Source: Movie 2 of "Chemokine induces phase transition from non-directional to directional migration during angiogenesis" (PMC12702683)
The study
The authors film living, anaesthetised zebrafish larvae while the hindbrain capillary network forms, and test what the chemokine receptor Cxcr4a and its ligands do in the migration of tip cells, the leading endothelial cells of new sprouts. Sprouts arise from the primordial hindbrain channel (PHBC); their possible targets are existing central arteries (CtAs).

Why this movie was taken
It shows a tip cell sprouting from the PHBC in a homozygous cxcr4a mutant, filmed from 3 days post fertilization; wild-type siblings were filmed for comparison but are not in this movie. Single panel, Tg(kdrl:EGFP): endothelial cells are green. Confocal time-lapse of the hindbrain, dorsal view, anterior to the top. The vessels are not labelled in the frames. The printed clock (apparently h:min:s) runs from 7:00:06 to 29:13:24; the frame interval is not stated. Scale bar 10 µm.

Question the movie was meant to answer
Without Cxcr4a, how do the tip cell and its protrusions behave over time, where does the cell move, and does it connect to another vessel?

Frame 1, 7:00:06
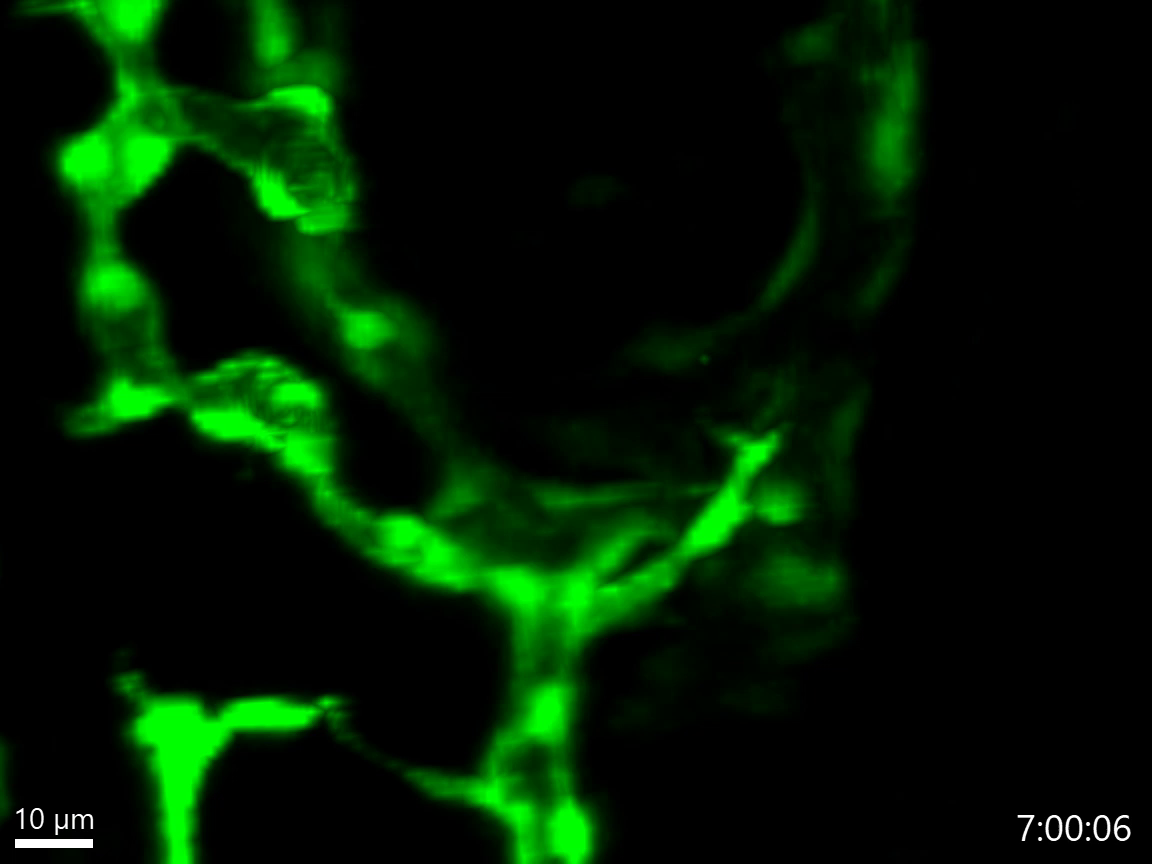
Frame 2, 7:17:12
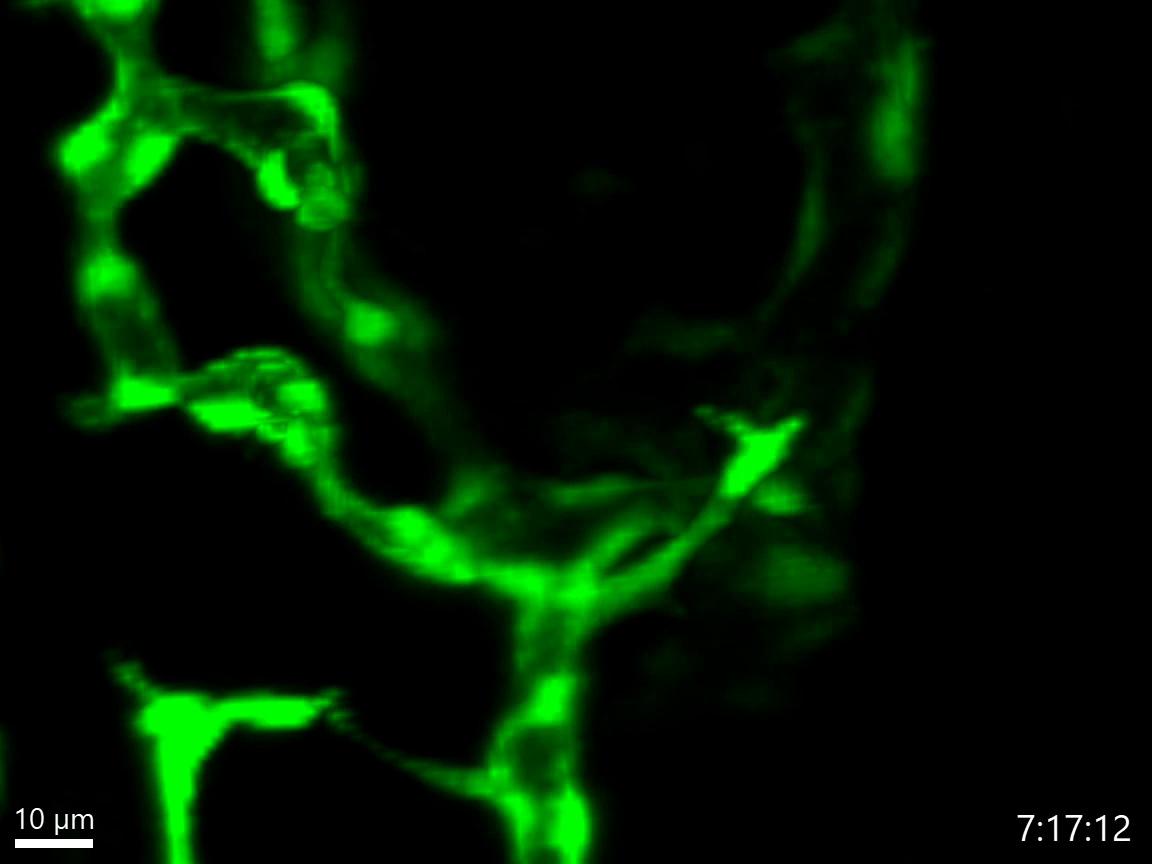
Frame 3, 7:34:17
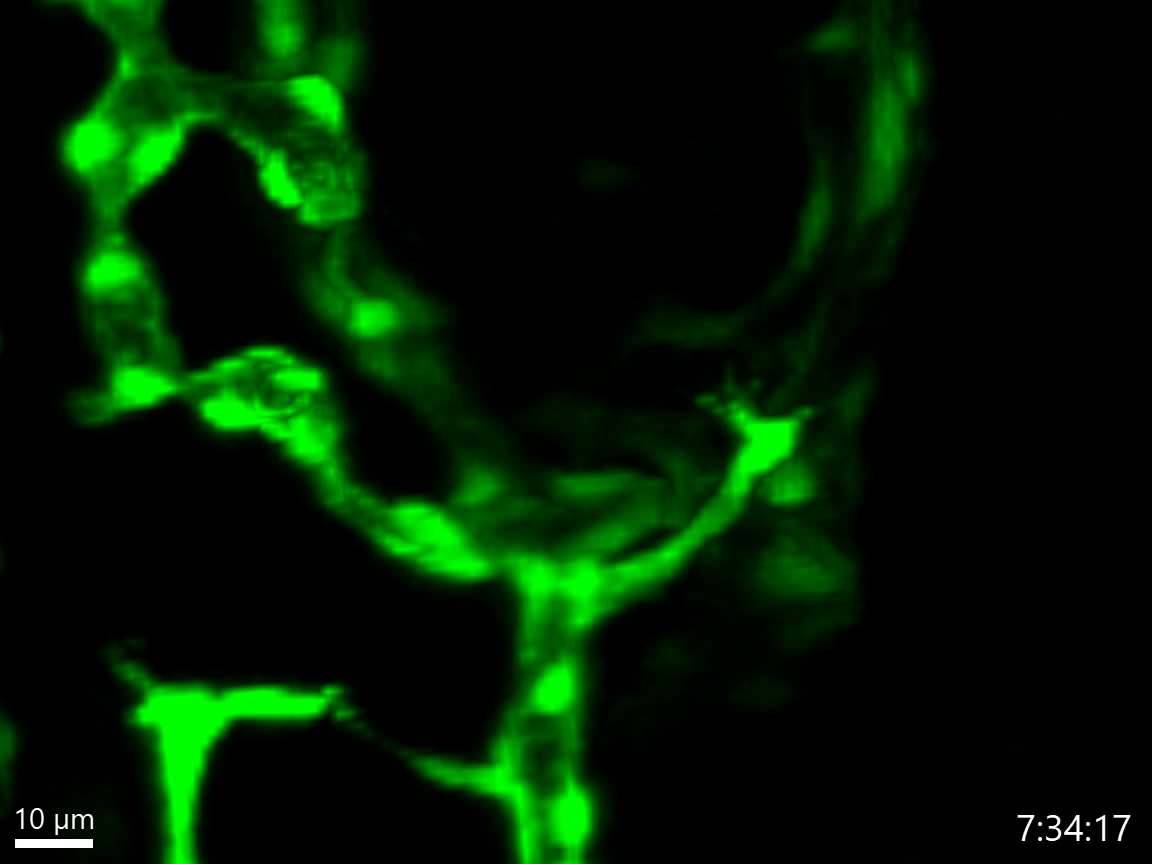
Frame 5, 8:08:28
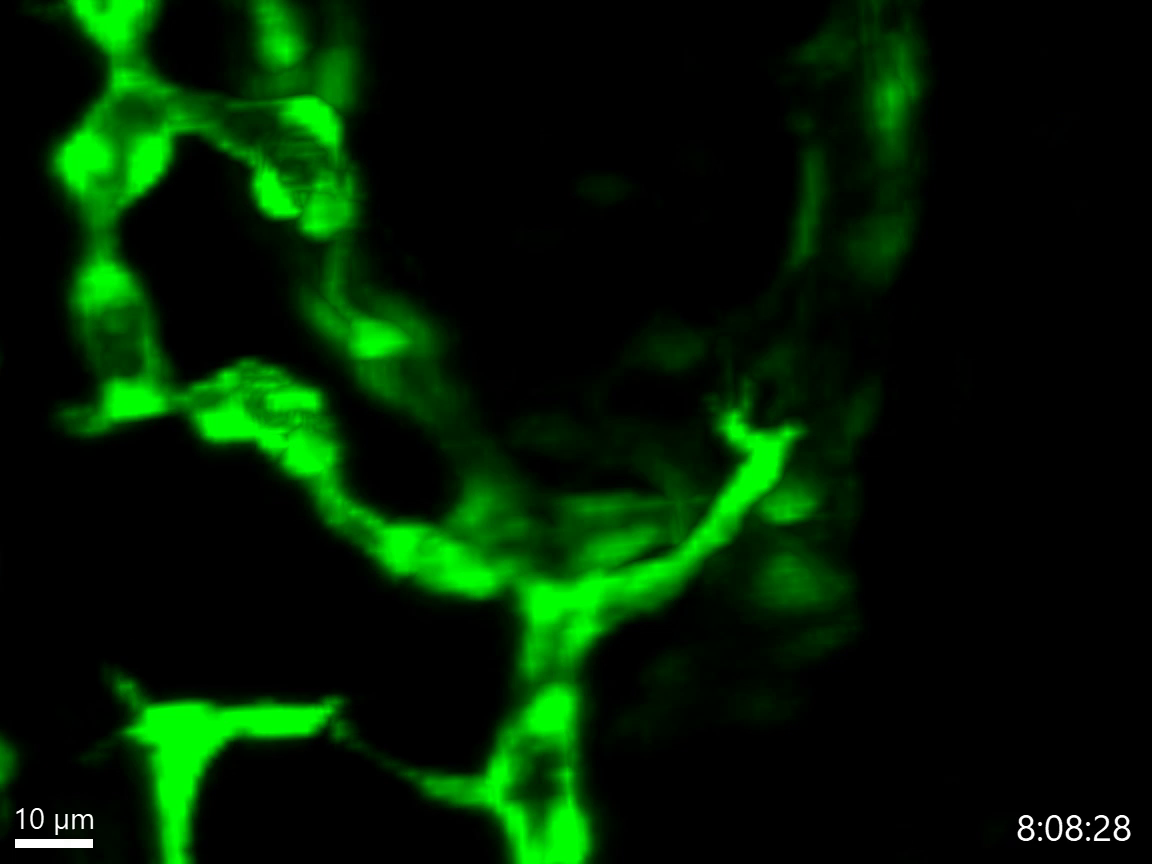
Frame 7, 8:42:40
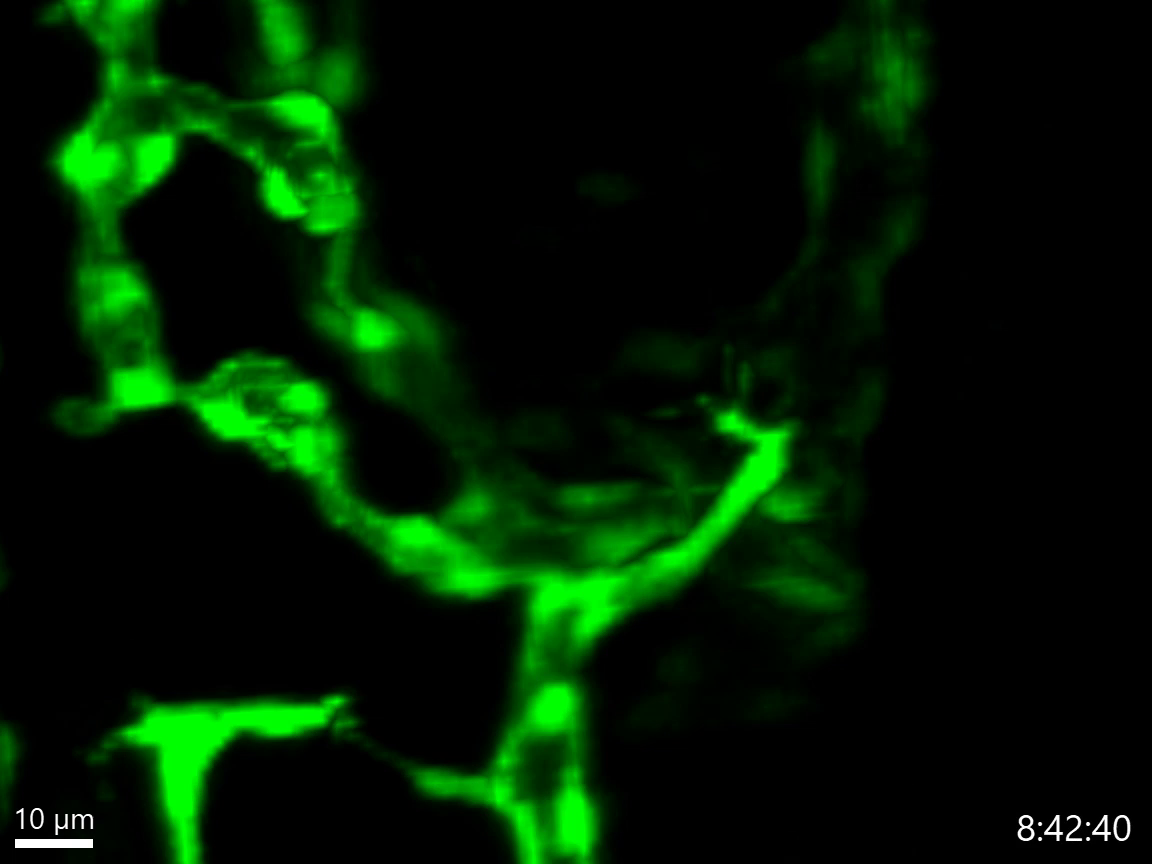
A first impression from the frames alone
The T-shaped sprout's stem and arm thin while its new bridge thickens. Frames: at 7:00 the stem and arm are stout and the gap to the neighbour holds only a faint thread. The thread is a continuous bridge by 14:07 and later about 4 µm wide. The arm is then down to about 2.4 µm, and the stem, by eye, falls from roughly 5 µm to 2-3 µm. The thickness order is thus reversed, and the notes did not follow the stem. Established: vessel networks can rewire by endothelial rearrangement and pruning. Inference: cells or cytoplasm may move toward the new connection, so the structure may be changing its supply vessel rather than simply adding a link. The neighbour may also be feeding the bridge. Depth tilt of the stem is the main alternative.

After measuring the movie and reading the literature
Sprout's old limbs thin as new bridge thickens
In one T-shaped vessel sprout in a zebrafish mutant brain, the stem shrank to a thin but unbroken thread and the arm narrowed over about a day while a bridge to the neighbouring vessel thickened; why this happened was not tested.

What could not be tested comes first. This rests on one T-shaped sprout in one larva, with no nuclear label, no blood flow, no z-stack and no matched wild-type T. My own first claim, that the stem thins before the bridge forms, did not survive a robustness test.

The first reader's description is nevertheless real. After repeats are removed (46 of 79 frames are distinct), the bridge grows from a thread to about 4.5 µm and the arm falls from about 4.1 to about 2.2 µm. The stem, judged by eye before, falls from about 5.6 to 2-2.5 µm and loses about two thirds of its signal. It is not general dimming: saturated area elsewhere rises, and the stalk of the unconnected sprout in the same larva does not thin, though that measurement is noisy. The late stem continues unbroken to brighter material, which speaks against loss from the imaged depth.

Timing depends on position. The bridge is half thick at 14.1 h on the clock. The stem reaches half width at 11.6 h when measured 15 µm below the node, but at 19.5 h when measured at 11 µm; the arm settles past half only at 22.7 h. So thinning travels toward the node, and the wedge there becomes a compact bulb. That fits a cell body drawing up out of the stem, but the movement of cells is inferred. A cavity opens in the node at about 15-19 h and closes, so lumen collapse may contribute. The bridge is built from both ends, the neighbour's stump advancing about 5 µm, and total projected area grows. A simple move of material from stem and arm to bridge is therefore not shown, and a change of supply vessel is unsupported: the stem never detaches.

It does not repeat elsewhere. Movie 1's wild-type stalk widens; movies 3 and 4 are too short. The paper's two example connections, as stills, show no obvious stem thinning (Fig. 5A).

The source paper counts abnormal sprout-to-sprout connections in these mutants, so such a bridge is expected. It does not describe the thinning, and its Fig. 2A crop omits the T. The nearest work is pruning in the zebrafish eye, where a new link is followed by loss of an older limb (PMC3795766); thin one-cell remnants and cell migration out of branches are also known (PMC4401649; PMC3419171).

Verdict: a confirmed single example of a known kind of remodelling. Nuclear labels, flow imaging and longer recording would show whether the stem is pruned.

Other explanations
1) Ordinary slimming of a stalk after its cell body moves forward, unrelated to the link. Probability 0.25. For: part of the stem thins before the bridge is solid, and the movement toward the node fits. Against: the wild-type stalk in movie 1 (n=1) and the unconnected stalk in the same larva (n=1) do not thin.
2) Lumen or vacuole opening and collapse. Probability 0.12. For: a cavity opens in the node at about 15-19 h and closes, and the stem near the node and the settled arm width change at about or after its closure. Against: does not explain the earlier thinning of the far stem.
3) Depth tilt or clipping. Probability 0.08. For: the stem dims, and no z-stack is available. Against: the late stem is uniform and continues to brighter material.
4) General dimming, bleaching or repeated frames: rejected; saturated area elsewhere about doubles and repeats were removed.

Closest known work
Nearest: PMC3795766 (passages opened), zebrafish eye: a new sprout joins a perfused vessel, makes a Y, then an older limb collapses, becomes partly one-celled and detaches. Same: a new link with loss of an older limb. Differs: there the limb was perfused, cells and junctions were labelled, and it detaches; here it is a sprout's own stem and stays attached.
PMC4401649 (passages opened): cells leave a pruning branch and a thin one-cell bridge remains. Differs: subintestinal vein and trunk, junctions tracked.
PMC3419171 (passages opened): midbrain loop segments pruned by lateral endothelial migration. Differs: midbrain, flow measured.
PMC12702683 (source, opened): sprout-to-sprout links, no thinning.
PMC4401640, PMC6031709, PMC8318303, PMC6294260: abstracts only.
Left as new: one mutant hindbrain sprout whose own stem and arm thin while its bridge to a neighbour thickens, without detachment by the end.

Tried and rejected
My first reading, that the stem as a whole thins hours before the bridge, failed the robustness test and is withdrawn. Fixed-box widths of the left, inner and right vessels drifted and are not used as controls; the left vertical vessel looks slimmer late by eye, but its widths (5.3, up to 9, then 4.2 µm) show no clean trend, so thinning special to the T is not proven. The shift of the arm-end bulge (14-15 to 21-24 µm) may be a detection effect early on. Arm lumen dip was too noisy. Material transfer is untestable in saturated projections. PMC3074447 was not available.

